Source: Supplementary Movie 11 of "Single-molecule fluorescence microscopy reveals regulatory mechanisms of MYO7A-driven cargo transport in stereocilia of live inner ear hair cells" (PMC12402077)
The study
The authors use light-sheet microscopy to follow single myosin molecules in stereocilia, the actin-based protrusions on the apical surface of hair cells, in live explants of newborn mouse vestibular sensory epithelium. They ask how myosin motors behave there under different conditions.

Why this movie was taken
It is the comparison motor for a MYO7A experiment. A P2 vestibular hair cell co-expresses HaloTag-MYO10-MD-FKBP (a monomeric MYO10 motor head) and FRB-DFCR-EGFP (a harmonin b fragment with an F-actin-binding domain). 500 nM AP21987 couples the two, to tether the MYO10 C-terminus to F-actin. HaloTag is sparsely labelled with JFX554 (0.3 nM), so that single molecules can appear as puncta. One panel, inverted greyscale: dark is JFX554 signal; EGFP is not displayed. Magenta circles are the authors' marks on selected molecules. Single plane every 100 ms, 0.0 to 49.9 s on the printed clock. Scale bar 5 µm.

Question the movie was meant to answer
How do single MYO10 heads behave in stereocilia when coupled to the harmonin b fragment?

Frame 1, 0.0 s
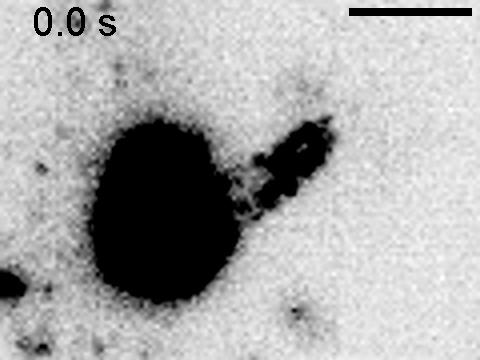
A newborn mouse vestibular hair cell carries a bundle of stereocilia, each a protrusion packed with parallel actin filaments whose barbed ends face the tip. MYO10 is a barbed-end-directed motor, so productive steps should carry it from base to tip. Here, though, it is reduced to a single head, which in the usual view cannot walk far because it lets go of actin in every ATPase cycle. AP21987 couples FKBP on the head to FRB on the harmonin b fragment, giving the complex a second, non-motor grip on F-actin. The experiment asks whether that tether lets the head advance, or whether it only holds the head in place or drags on it.

At the start, JFX554-labelled heads fill the cell body and have already entered the bundle, which extends about 5 µm from it. Signal is dense over the distal bundle and patchier near the base, where a few separate spots show. This fits tipward accumulation, but actin binding along the shafts, thinner tapered bases or the plane of focus could give the same pattern. The display is saturated and molecules overlap, so single heads cannot yet be told apart over most of the bundle. Bleaching will probably thin the signal. One frame says nothing about movement, and hidden EGFP means coupling is assumed.

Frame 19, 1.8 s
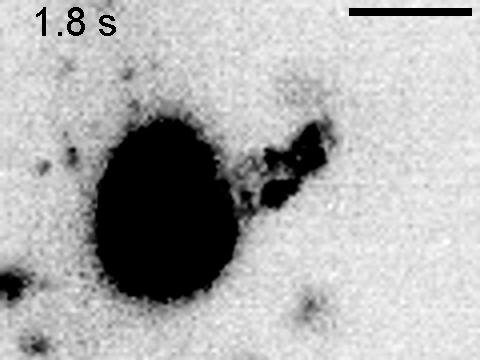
The stereocilia are losing visible labelled MYO10 heads faster than new ones replace them: by 1.8 s the nearly continuous distal signal has opened into separate clusters with paler gaps. JFX554 bleaching probably accounts for much of this, since a labelled structure outside this cell, at the edge of the field, fades too. Heads releasing actin and diffusing away, or slight movement out of the plane, could add to it. The cell body is too saturated to show any loss.

The surviving clusters stay dense over a few hundred milliseconds. Freely diffusing protein would probably blur along a shaft within single exposures, so some heads are probably held on actin, by the motor, the harmonin b fragment or both. A spot at the distal end darkens by 0.6 s and is faint by 0.9 s, too brief to call tip delivery. No individual head can yet be followed from base to tip, so the frames do not yet distinguish tether-assisted stepping from simple anchoring.

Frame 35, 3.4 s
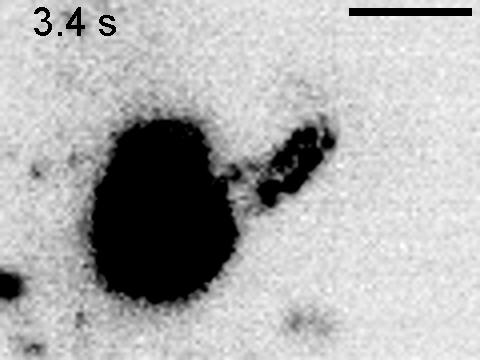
The bundle now retains most of its labelled MYO10 heads: after the rapid early loss, it thins little between 1.8 and 3.4 s, while its clusters keep rearranging. They increasingly line up in two rows along the bundle axis, probably heads on separate stereocilia or groups of them. The dense cluster at the proximal end of one row stays nearly in place for the whole 1.6 s. Dimeric MYO10 in filopodia moves at several hundred nanometres per second, so a cluster walking together at that speed would have shifted visibly. This favours anchoring there, though heads could be leaving and being replaced.

At the distal end, a compact spot is distinct by 2.6 s and persists to 3.4 s, so some heads probably stay bound near a tip. None can be traced arriving along a shaft. Near the base, one spot is gone by 2.1 s and another darkens beside the cell body by 3.4 s, which could be entry, binding or a focus change. Tether-assisted stepping remains unproven.

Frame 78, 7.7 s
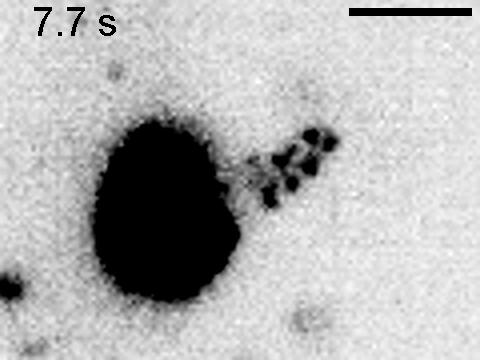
The bundle keeps shedding labelled MYO10 heads unevenly: the signal between clusters fades, leaving about seven compact, roughly micron-spaced foci by 7.7 s. Bleaching or release of scattered heads probably exposes these sites, where heads stay bound longest or are replaced fastest. Saturated foci may each hold several heads.

The proximal cluster shrinks but shifts by no more than a few tenths of a micron in 4.3 s, whereas collective walking at several hundred nanometres per second would have carried it over a micron. The spot at the distal end also keeps its place, weakening by 7.0 s and strong again by 7.7 s, so its heads may turn over or flicker.

Some fixed foci could be tips of stereocilia of different heights rather than shaft anchors, which would make stillness compatible with earlier tipward delivery. Near the base, several small spots appear around 4.8 s and largely fade by 6.3 s, suggesting brief binding or passage through focus. None can be linked reliably to a distal spot.

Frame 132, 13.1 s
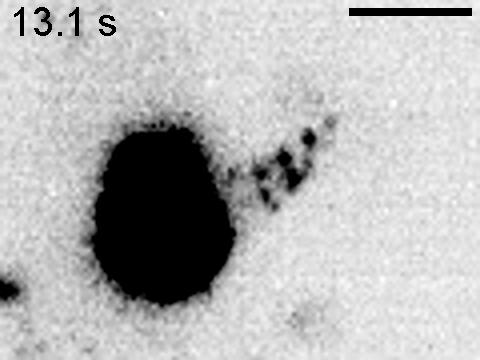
One labelled MYO10 head now gives the first traceable tipward movement, while most heads stay at long-lived sites. The authors mark a molecule leaving the edge of the cell body at 10.6 s and following it into the bundle base until 11.3 s; it advances by roughly 0.8 µm, about 1.2 µm/s, toward the barbed ends. Full-length MYO10 makes smooth filopodial runs at about 0.9 to 1.4 µm/s (PMC5077179), so motor stepping is plausible, but the path is short and crosses the haze beside the cell body, where entry by diffusion could look alike. Whether the harmonin b fragment holds the head on actin is inferred.

Three inner foci remain within about 0.2 µm of their 7.7 s positions. The proximal cluster stays dense to 11.3 s, then thins sharply at about 11.5 s and afterwards flickers as smaller spots. Neighbouring foci stay strong, so release or bleaching of some heads is more likely than whole-bundle defocus. The marked head vanishes short of this cluster, so it is not seen to refill it.

The distal-end focus persists to about 12.8 s, then is lost, leaving a fainter spot about 0.7 µm away that could be a different head or stereocilium. No tipward accumulation is evident, although bleaching could hide it.

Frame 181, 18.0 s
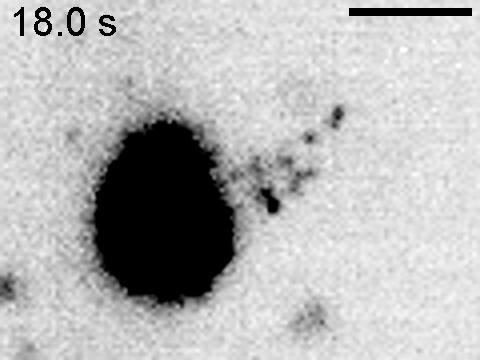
A second labelled MYO10 head moves tipward, and the outermost site of the bundle gains a lasting occupant. The authors' mark advances almost every 100 ms from 13.8 to 14.7 s, about 1.3 µm at roughly 1.4 µm/s, with short pauses between 14.1 and 14.6 s. That fits motor stepping with the harmonin b fragment probably keeping the head near actin. Other heads crowd its path, however, so a swap of molecules or a tethered hop remains possible. It ends at an inner focus that was already occupied.

The strong focus in the outer bundle only flickers at 14.7 s: it is dense again until about 15.1 s, then weakens in one abrupt step and stays in place at the lower level to 18.0 s. Such a step suggests that one or more of several heads bleached or let go.

Between 15.2 and 15.9 s, spots appear at changing places along the micron beyond this focus, shifting both tipward and baseward by up to a micron between frames. From about 16.0 s a spot stays at the outer end of that stretch. This looks more like a rapidly diffusing head, or several, being captured near a tip than a steady walk to it.

At the former proximal cluster two small spots remain and one strengthens by 18.0 s as central foci fade, so rebinding or blinking probably continues there.

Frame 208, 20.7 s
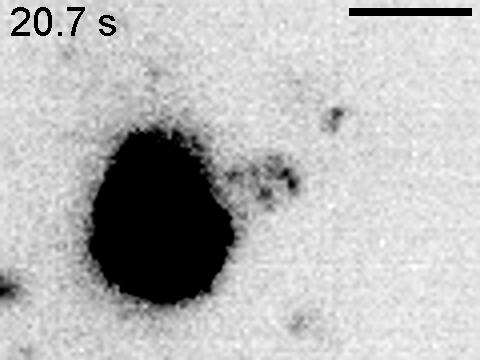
The labelled MYO10 heads mostly hold fixed sites over this interval, and one of the longest-lived sites empties. The focus in the outer half of the bundle, already weakened since 15.2 s, keeps its position until about 19.1 s and then disappears within one or two exposures. So abrupt a loss after more than 19 s of occupation fits bleaching or release of the last bound head or heads better than a walk away, and the distal spot does not strengthen in a way that would show delivery.

Around 18.4 to 18.9 s other spots briefly appear beside this focus and along the shaft between it and the distal spot, changing place from frame to frame. They are probably mobile heads sampling the shaft, but several different heads binding in turn would look the same.

The proximal site stays occupied to 20.7 s, flickering and shifting by a few tenths of a micron, and a focus slightly further out also holds its place. The distal spot has now lasted over 4 s, fading and recovering, consistent with retention near a tip or repeated refilling. Fixed neighbours argue against bundle drift, while blinking and slight focus change could produce some of the turnover.

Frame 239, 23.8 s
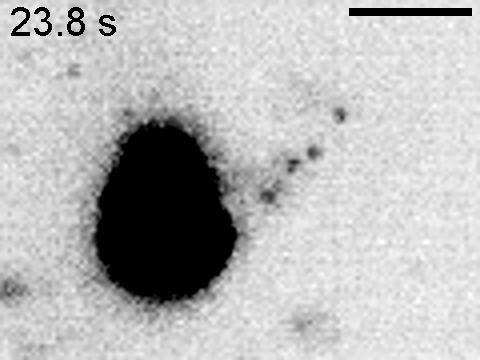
One or more labelled MYO10 heads move to and fro along the outer bundle instead of advancing steadily. A spot lies about 1 µm short of the distal focus at 21.5 s, then roughly 1.1 µm further toward the base by 21.9 s, where it stays until about 22.3 s. A barbed-end motor should not walk baseward, and over 2 µm/s is fast for MYO10, so if this is one head it probably diffuses along the actin bundle, with the harmonin b fragment a likely but unseen guide. Two heads binding in turn could mimic the shift.

From 22.4 s a second spot is present at the same time, so changes sampled half a second apart cannot be joined into one slow tipward walk. It ranges over the outer micron until about 23.0 s, at times beside the distal focus, without leaving that focus lastingly stronger. Mobile spots continue to change place up to 23.8 s.

The proximal focus stays within about 0.2 µm throughout, while a strong spot beside the cell body at 21.2 s is gone by 21.7 s. The distal focus has now lasted over 7 s. Held and mobile heads therefore share the bundle, and the mobile ones show no lasting tipward drift here.

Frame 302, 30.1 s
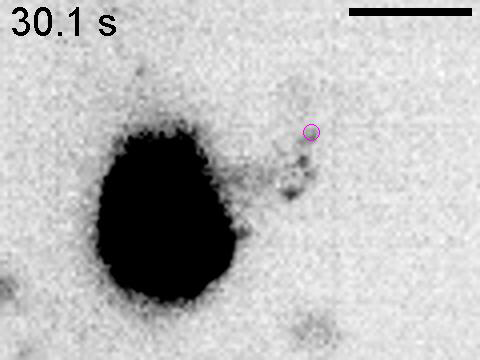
Two labelled MYO10 heads move tipward here and then stop. The molecule marked in the outer bundle advances about 1.1 µm from 26.3 to 27.5 s, roughly 0.9 µm/s. It pauses, slips back slightly by 27.9 s, moves out again, and from 28.6 to 30.1 s holds its place, about 1.4 µm from where it was first marked. Inner foci stay in place during the main advance, arguing against whole-bundle drift. The speed lies in the range of full-length MYO10 in filopodia (0.9 to 1.4 µm/s, PMC5077179), so motor stepping with the harmonin b fragment probably keeping hold of actin is a good reading, though biased-looking diffusion is not excluded. The head stops within about 0.2 µm of the outer site that was occupied until 19.1 s. A shared stopping place suggests the tip of a shorter stereocilium, or another preferred binding site.

A second, very strong spot emerges at the cell-body edge at 27.3 s, moves about 0.8 µm into the bundle base by 28.2 s, then stays put and vanishes within one exposure after 29.3 s. That ending fits bleaching or abrupt release, although its strength suggests it might carry more than one label.

The proximal focus, occupied until now, is lost at about 28.3 s, and from 28.8 s unmarked inner spots change place from frame to frame, probably mobile heads. The distal focus disappears between 24.8 and 25.9 s after more than 8 s.

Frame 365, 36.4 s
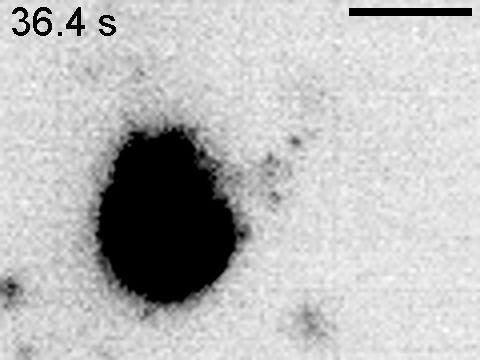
The labelled MYO10 head that had run tipward stays put, and another head makes a short advance near the base. The outer molecule remains marked at the same site until 33.1 s, a hold of over 4 s since 28.6 s, although at its earlier 0.9 µm/s it would have covered about 4 µm. Fainter signal at that site recurs to about 35.1 s, from blinking or from another head binding. The run therefore ended in a stable hold, at a tip or obstacle or because the harmonin b fragment anchored it.

A second site about 0.7 µm inward holds a spot at 31.2 and 32.2 s, empties, and is occupied again at 36.4 s, supporting repeated binding at preferred places. The two strong inner foci of 30.1 s fade by 31.2 s, leaving weak, changing spots.

The molecule marked in the inner bundle moves about 0.5 µm tipward from 34.9 to 36.0 s, roughly 0.5 µm/s, then a spot lies close to its last place at 36.4 s without a clear further advance. The spot is faint and its position jitters by 0.1 to 0.2 µm, so slow stepping is plausible but tethered diffusion could produce so small a shift. Heads at the cell margin just outside the bundle keep one position, strengthening and weakening, so turnover there is likely.

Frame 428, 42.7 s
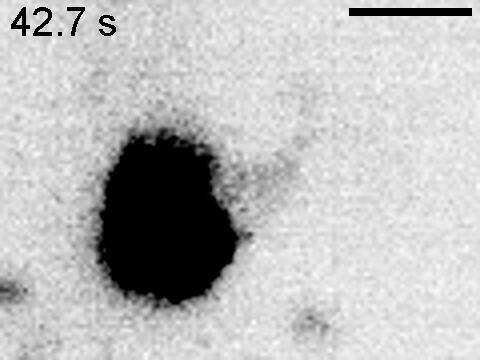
Labelled MYO10 heads keep one outer site almost continuously occupied, while other heads move too fast for simple stepping. The site filled at 36.4 s holds a flickering spot until about 41.9 s, shifting by no more than about 0.2 µm, whereas even a 0.5 µm/s walk would have crossed more than 2 µm. At 38.4 to 38.6 s a second spot lies about 0.5 µm further out, close to where the earlier marked head had stopped. Both are present together, so this is a second head binding nearby more than one head slipping to and fro.

From 37.3 to 37.7 s signal stretches as a streak up to 2 µm along the shaft. At about 1 µm/s stepping blurs a head by only 0.1 µm per 100 ms exposure, so the streak is probably several heads or rapid diffusion. At 40.1 to 40.4 s an unmarked spot shifts tipward by about 1 µm and is replaced by one back near its start at 40.5 s, again more like diffusion, or different heads, than a walk.

After 41.9 s compact spots become brief and weak, and none is resolved at 42.7 s itself. Spots at 42.5 and 42.6 s show that this is a momentary gap more than an emptied bundle. The spot at the cell margin persists, so field-wide defocus is unlikely.

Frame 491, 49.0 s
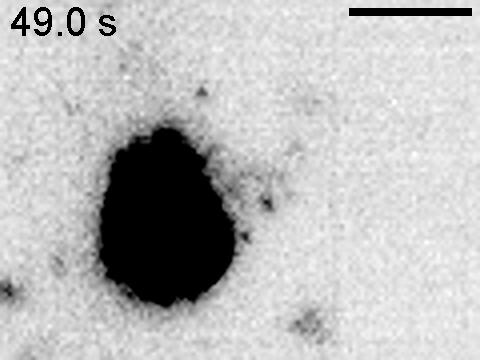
Labelled MYO10 heads in the bundle now show rapid movement in both directions along the shafts. Compact spots are present again by 42.9 s, so the gap at 42.7 s was brief: other heads bind, leave a dark state or return to focus. In the outer bundle, a faint, intermittent spot stays near the site occupied from 36.4 to 41.9 s, as expected for retention or repeated binding.

From 47.1 s a conspicuous spot can be followed at most exposures. It goes from the bundle base about 2.3 µm tipward by 47.6 s, an average of over 4 µm/s, although two spots are present part of the way. It then shuttles over 0.5 to 1 µm to 48.5 s, lies furthest out at 48.6 s and drops almost 2 µm toward the base by 49.0 s, over 1 µm of this within a single 100 ms interval. MYO10 walks only toward barbed ends, at about 0.9 to 1.4 µm/s in filopodial runs (PMC5077179). If one head carries this signal, it therefore mostly diffuses along the bundle, perhaps loosely guided by the harmonin b fragment; exchange between heads could contribute.

The cell-margin spot holds its place, arguing against drift. Heads thus alternate between held and freely mobile states, and no sustained tipward run is seen here.

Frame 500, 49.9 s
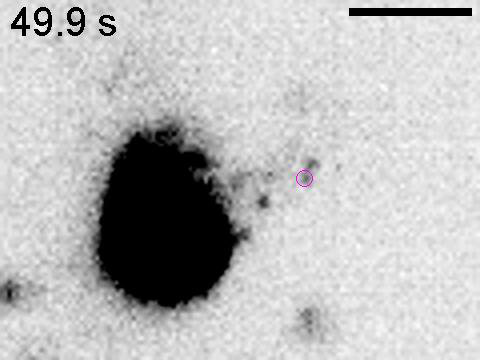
A labelled MYO10 head makes the best-resolved tipward movement of the recording. The molecule the authors mark travels about 1.1 to 1.2 µm from 49.1 to 49.9 s, averaging roughly 1.5 µm/s, with most 100 ms steps outward and only small backward ones. It separates at 49.1 s from the place where the wandering spot had just been, leaving an inner spot that shifts by only about 0.2 µm. Another spot nearer the tips holds its place after appearing around 49.4 s, so bundle drift is unlikely.

The speed is close to the upper end of smooth full-length MYO10 runs in filopodia, about 0.9 to 1.4 µm/s (PMC5077179), so motor travel is plausible, with the harmonin b fragment perhaps keeping the head near actin between cycles. Speed alone cannot settle this, because spots in this stereocilium or its neighbours had just covered larger distances in both directions. What distinguishes this head is its steady progress, and a short one-way diffusive excursion remains possible.

The stationary neighbours suggest that other heads stay anchored. The recording ends with the marked head still about 0.7 µm short of the outer spot, so tip delivery is not shown.

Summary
Stereocilia contain parallel actin filaments with barbed ends at their tips, so MYO10 stepping should carry a head tipward. A single head should detach during each ATPase cycle; AP21987 coupling to the harmonin b fragment should give it a second grip on actin. At 0.0 s labelled heads crowded the bundle. They thinned, probably mostly through bleaching, leaving about seven foci by 7.7 s. Some sites stayed occupied far longer: one in the outer bundle until 19.1 s and the proximal one until about 28.3 s, while a distal one filled from 16.0 to 24.8 s. Marked heads advanced tipward at 10.6 to 11.3, 13.8 to 14.7, 26.3 to 27.5, 27.3 to 28.2, 34.9 to 36.0 and 49.1 to 49.9 s, each by about 0.5 to 1.3 µm. Two then stopped, one holding its site for over 4 s. Other spots moved rapidly both ways, notably at 21.5 to 21.9 and 47.1 to 49.0 s. Long holds and diffusion-like movement, with occasional short tipward runs, describe the system better than steady transport.

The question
The movie answers partly. Most coupled MYO10 heads appear held or repeatedly bound at fixed sites, some move to and fro, and a few make short tipward runs at roughly 0.5 to 1.5 µm/s. The best evidence is 49.1 to 49.9 s (about 1.5 µm/s) and 26.3 to 27.5 s (about 0.9 µm/s), where spots can be followed frame by frame beside fixed neighbours. The 13.8 to 14.7 s run is weaker because other heads crowd it. Retention is clearest at 28.6 to 33.1 s and 36.4 to 41.9 s. A walk that delivers a head to an identified tip was not seen, although the 26.3 s run ended at a site occupied earlier. In the companion movie of uncoupled MYO10 heads (Supplementary Movie 8), marked heads also advance tipward at about 0.9 to 1.4 µm/s, so the tether is not needed for such runs. The few marked heads do not show whether it slows, lengthens or interrupts them. EGFP is not displayed, so coupling of each head is assumed.

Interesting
First, heads favour particular sites. The head that ran from 26.3 s stopped within about 0.2 µm of the place occupied until 19.1 s, and another site about 0.7 µm inward was filled repeatedly. These could be tips of shorter stereocilia or shaft sites rich in harmonin fragment. Preferred binding is moderately certain; the cause is unknown. Imaging a tip marker and EGFP alongside would distinguish them.

Second, bundle signal falls for about 26 s and then changes little, although bleaching should continue. New unbleached heads probably enter from the cell body about as fast as others are lost. Confidence is low to moderate, because out-of-focus haze could set the floor; selective bundle bleaching followed by low-dose recovery imaging, with and without AP21987, would measure entry.

Third, apparent shifts of more than 1 µm within a few hundred milliseconds, including baseward ones, suggest that heads alternate between stepping, holding and diffusion along the bundle. Full-length MYO10 in filopodia likewise mixes tipward runs, stalls and back-and-forth motion (PMC5077179), and single-headed myosin IX uses its own actin tether to stay processive (PMC3887004). Confidence is moderate for mobility but low for single paths, because different molecules may be linked. Sparser labelling and motor-dead heads would show how many short runs diffusion alone produces.

